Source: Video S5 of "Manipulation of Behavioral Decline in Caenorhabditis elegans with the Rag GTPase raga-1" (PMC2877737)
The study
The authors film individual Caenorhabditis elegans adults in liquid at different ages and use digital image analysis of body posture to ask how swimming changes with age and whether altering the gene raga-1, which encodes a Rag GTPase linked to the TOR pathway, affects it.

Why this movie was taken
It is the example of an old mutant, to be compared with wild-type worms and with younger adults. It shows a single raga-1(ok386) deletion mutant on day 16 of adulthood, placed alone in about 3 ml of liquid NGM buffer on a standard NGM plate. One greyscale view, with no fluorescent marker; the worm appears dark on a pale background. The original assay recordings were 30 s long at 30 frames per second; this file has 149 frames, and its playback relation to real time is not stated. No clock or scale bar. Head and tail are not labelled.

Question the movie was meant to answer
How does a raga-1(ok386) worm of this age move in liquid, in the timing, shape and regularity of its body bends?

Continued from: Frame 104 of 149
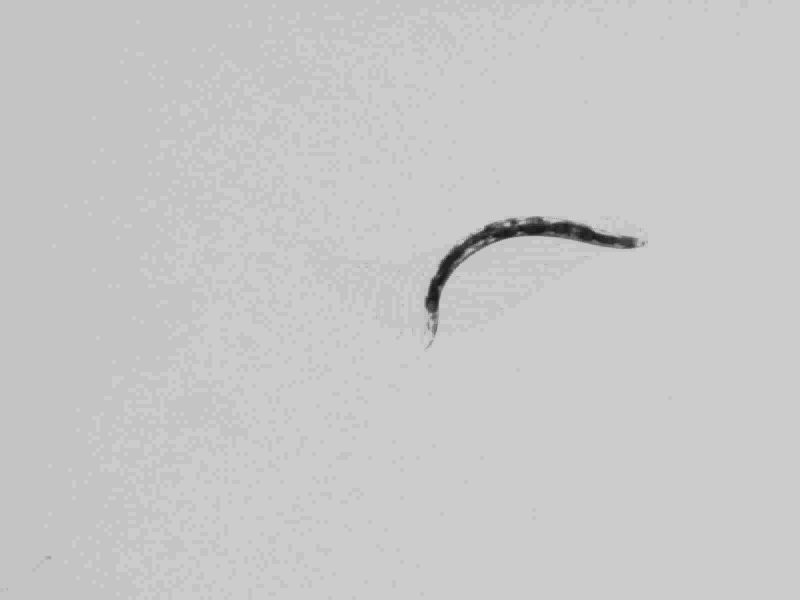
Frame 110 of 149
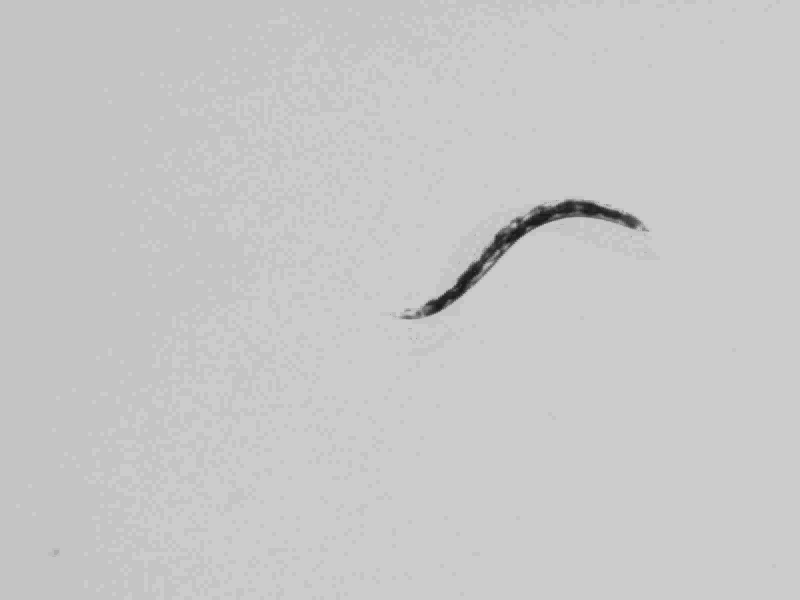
The worm's motor circuit now launches the eighth bend while the seventh passes into the far half. The earlier tip turn at frame 104 was ambiguous, but it now reads as the start of this stroke. The pale end swings outward first and, by frames 109-110, curves against the main bend, pointing ahead of its own sweep. Drag would hold it back, so contraction on the formerly stretched side is likely. The gut-filled front third straightens behind it, probably through muscle release, with elastic recoil possibly helping.

The far end loses its last counter-curve by about frame 106, finishing the sixth stroke. The strongest curvature then moves into the far third, where inner-side muscle is probably shortening.

Front straightening was fastest around frames 77-79 in the sixth stroke, and the front reaches a similar stage here about 30 frames later. The shorter cycle estimate therefore holds, with no missed stroke or stall.

The particle stops near frame 107 and the worm's drift toward its far end ends at the same time, so the flow that carried both has probably died away.

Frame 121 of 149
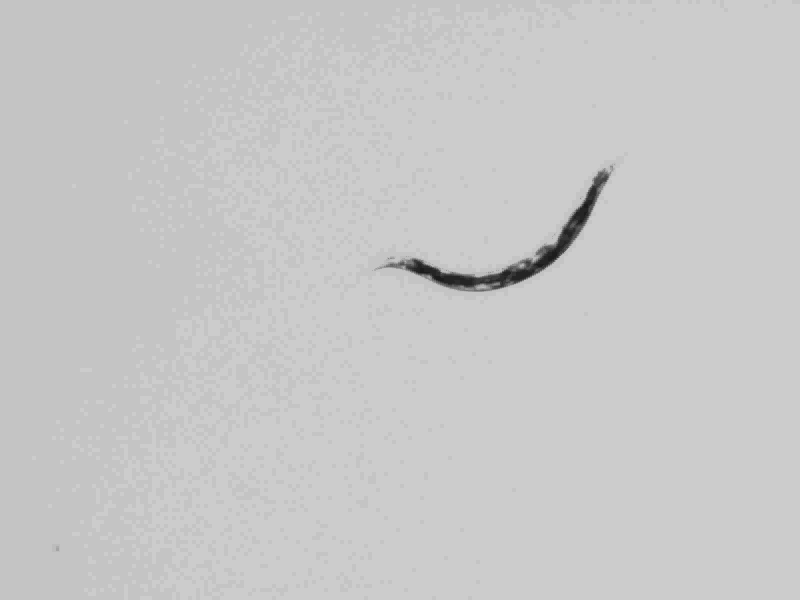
The worm's motor circuit carries the eighth bend from the pale end into the midbody and completes the handover at the far end. The bend is centred in the pale end's quarter by frame 114, then broadens along the gut-filled middle, while the seventh bend shrinks into the far quarter and is nearly gone by frame 121. Inner-side muscle along the middle is probably now shortened, with far-end muscle releasing.

The pale tip begins turning outward around frames 116-119, after similar turns near frames 74, 89 and 103, but no ninth bend has formed. A C matching frame 91 after about 30 frames shows that the rhythm remains even.

This is the shallowest bend so far in the middle of the body: it turns about 67 degrees there, against 83, 75 and 72 in the second, fourth and sixth, while the opposite strokes stayed near 76-86. Force on this side may be falling slightly, or the body may be rolling a little.

A small bump stands on the inner side about 60-65% of the way from the pale end, just in front of a notch. The notch also appears in earlier bends to this side (frames 28, 60, 91), so it is probably a fold beside a lobe of gut or gonad; a vulva would normally lie nearer mid-body.

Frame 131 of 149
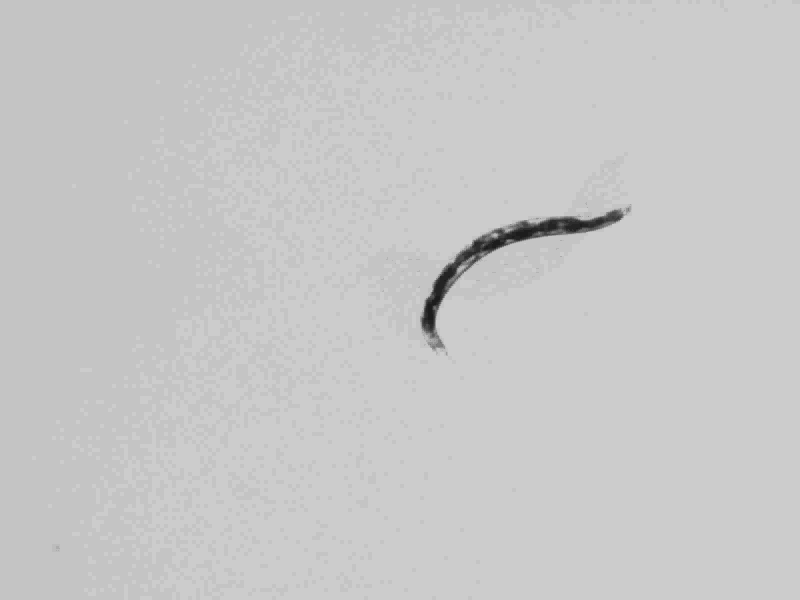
The worm's motor circuit now launches the ninth bend, the stroke foreshadowed by the tip's outward turn near frame 119, and carries it into the midbody. The pale end angles over first, hinging where the gut begins. The front half straightens by about frames 123-126, then arches the opposite way, so muscle on the formerly stretched side is probably being recruited backward. At frame 131 the pale end still points into its sweep, which favours active contraction over drag. It hooks as firmly on this side as in the seventh bend, unlike its weak curl in the sixth and eighth. The eighth bend retreats into the far quarter, leaving a slight counter-curve where far-end muscle is probably releasing.

This posture falls between those of frames 99 and 104, and the midbody changes sides 28 frames after the matching handover, so the cycle stays just under 30 frames with no visible pause.

The small bump becomes indistinct by frames 128-131 as its side lengthens, which fits a fold that forms when that side shortens. It does not show which side is ventral.

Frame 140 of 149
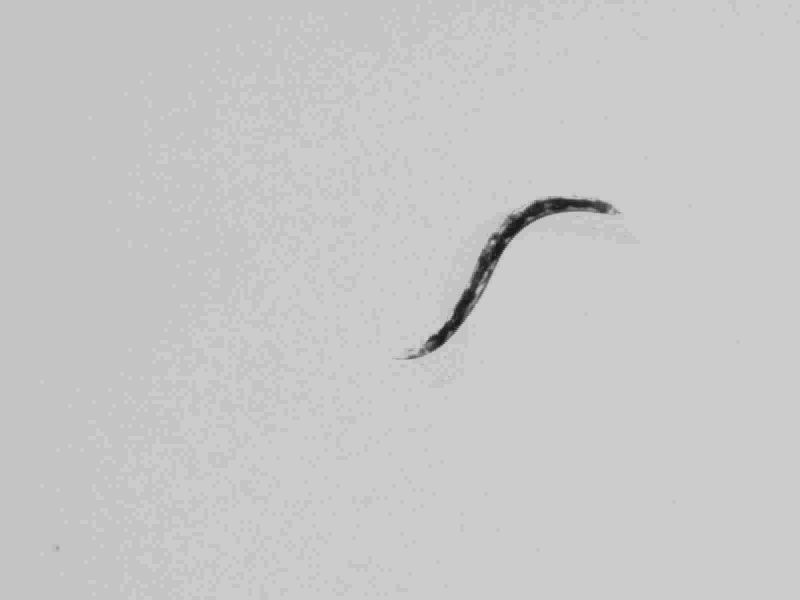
The worm's motor circuit finishes the ninth bend's passage into the far half and launches the tenth from the pale end. The far end loses the eighth bend's last counter-curve by about frame 134, briefly leaving a single C. The pale tip meanwhile turns outward, and by frames 137-140 it curves ahead of its own sweep, which favours active contraction on the formerly stretched side over drag. The gut-filled region behind it straightens fastest around frames 135-139, then starts to arch the same way. Muscle release and perhaps elastic recoil probably give way to contraction there, while inner-side muscle in the far third is still shortened.

The tip's turn near frame 134 follows that near 104, and this S resembles frame 110, keeping the cycle near 30 frames. Ten successive bends without a missed stroke show sustained, regular alternation in this day-16 mutant, though not that raga-1 loss causes it.

With the particle still, the body has moved about 6-8% of its length toward the pale end in the last cycle. Thrust from the wave is therefore working, though slowly, and the probable head leads.

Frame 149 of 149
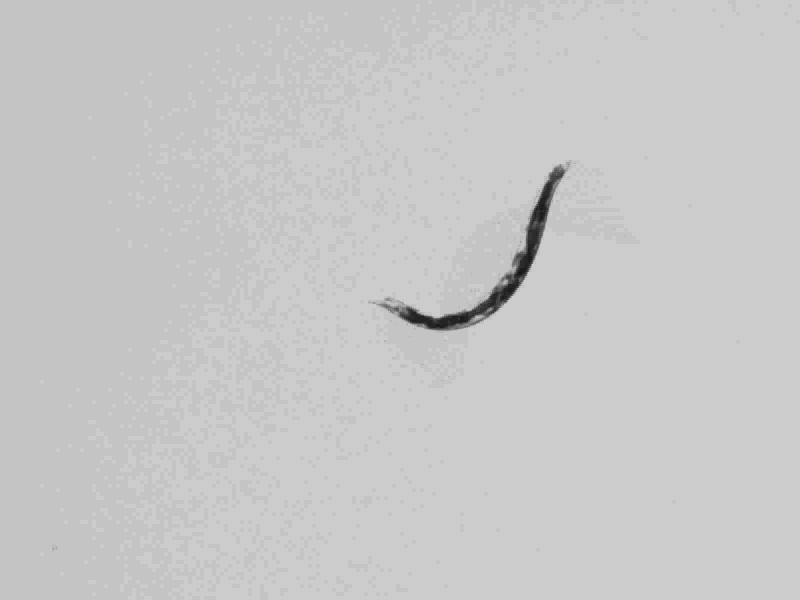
The worm's motor circuit carries the tenth bend from the pale end into the midbody, and the old ninth bend retreats into the far quarter, leaving a slight counter-curve. Inner-side muscle along the middle is probably now shortening as far-end muscle releases. By frame 149 the pale tip turns outward; drag or muscle release could explain this, and no eleventh bend has formed.

That turn comes about 14-16 frames after the previous one, and the posture is close to that of frame 119, so the cycle stays near 30 frames. The inner-side bump returns at the same place as that side shortens, as a fold would.

Across the movie, this day-16 mutant makes broad, propagated, regularly alternating bends with no visible pause. The cycle shortens gradually from about 34 to about 29-30 frames, while the even-numbered bends grow about a fifth shallower at mid-body through the eighth, and the pale end curls less on that side. If played at 30 frames per second, this is about one cycle per second over five seconds, too short to test endurance. One animal cannot show that raga-1 loss preserves swimming. The paler, starting end is probably the head.

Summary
Swimming depends on motor neurons exciting body-wall muscle on one side while relaxing the other, with stretch feedback probably helping pass each bend along an elastic, pressurised body. This day-16 mutant made about ten successive bends, all starting at the longer, paler end, probably the head, and running off the other. The posture alternated between a shallow S, as one bend replaced another (frames 1, 17, 36, 53, 110), and a broad C, as a bend filled the midbody (frames 10, 28, 44, 60, 76, 91, 121). The pale end usually turned first. The gut-filled region behind it then straightened quickly and bent the same way more slowly, while the far end finished the previous stroke. Half cycles took about 15-18 frames early and 14-16 later. Liquid flow carried the worm until about frame 107; afterwards it advanced toward the pale end by roughly 6-10% of its length per cycle. The contractions are inferred from shape, because neither neurons nor muscles were labelled.

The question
The movie answers this well for one worm. Its bends travel the whole body, with a wavelength of about 1.6-1.7 body lengths, and alternate without a missed stroke. The cycle is regular but shortens gradually from about 34 to 29-30 frames, roughly 0.9 to 1 per second at 30 frames per second. The two sides are not equal: odd-numbered bends turn the body from neck to far end through about 93-124 degrees, even ones through about 63-85. The study's example day-1 animals cycle faster, every 17-18 frames in wild type and about 13 in the raga-1 mutant. The example day-16 wild type completes little more than one slow bend cycle in as many frames, and its far end hardly moves. This mutant is thus slower than the young worms but swims far more vigorously than that old wild type. With one animal each, this suggests but cannot show that raga-1 loss preserves swimming, and five seconds cannot test endurance.

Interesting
1. As the cycle shortens, even-numbered bends become about a fifth shallower at mid-body (about 83 to 67 degrees from the second to the eighth), and the pale end curls less on that side. One muscle side may be losing force, or the worm may be rolling slightly. Confidence is moderate for the change, low for its cause. Tracking full 30-second recordings, with calcium imaging of both muscle sides, would test it.

2. The pale tip often turns before its neighbouring region, sometimes curving ahead of its own sweep (frames 36, 110, 140). Local muscle may start each stroke there. Confidence is moderate for frames where drag would oppose the turn, and low elsewhere. Calcium imaging of muscle, with local optogenetic silencing, could separate contraction from drag.

3. Bends start at a pale, tapered end in this worm and in the five other movies of the study that were compared. Since sustained swimming is normally forward, driven by B-type motor neurons, the pale end is probably the head and its clear stretch the pharynx region, despite its thread-like point. Confidence is high for wave direction, moderate to high for head identity. Higher magnification or a pharyngeal marker would settle it.

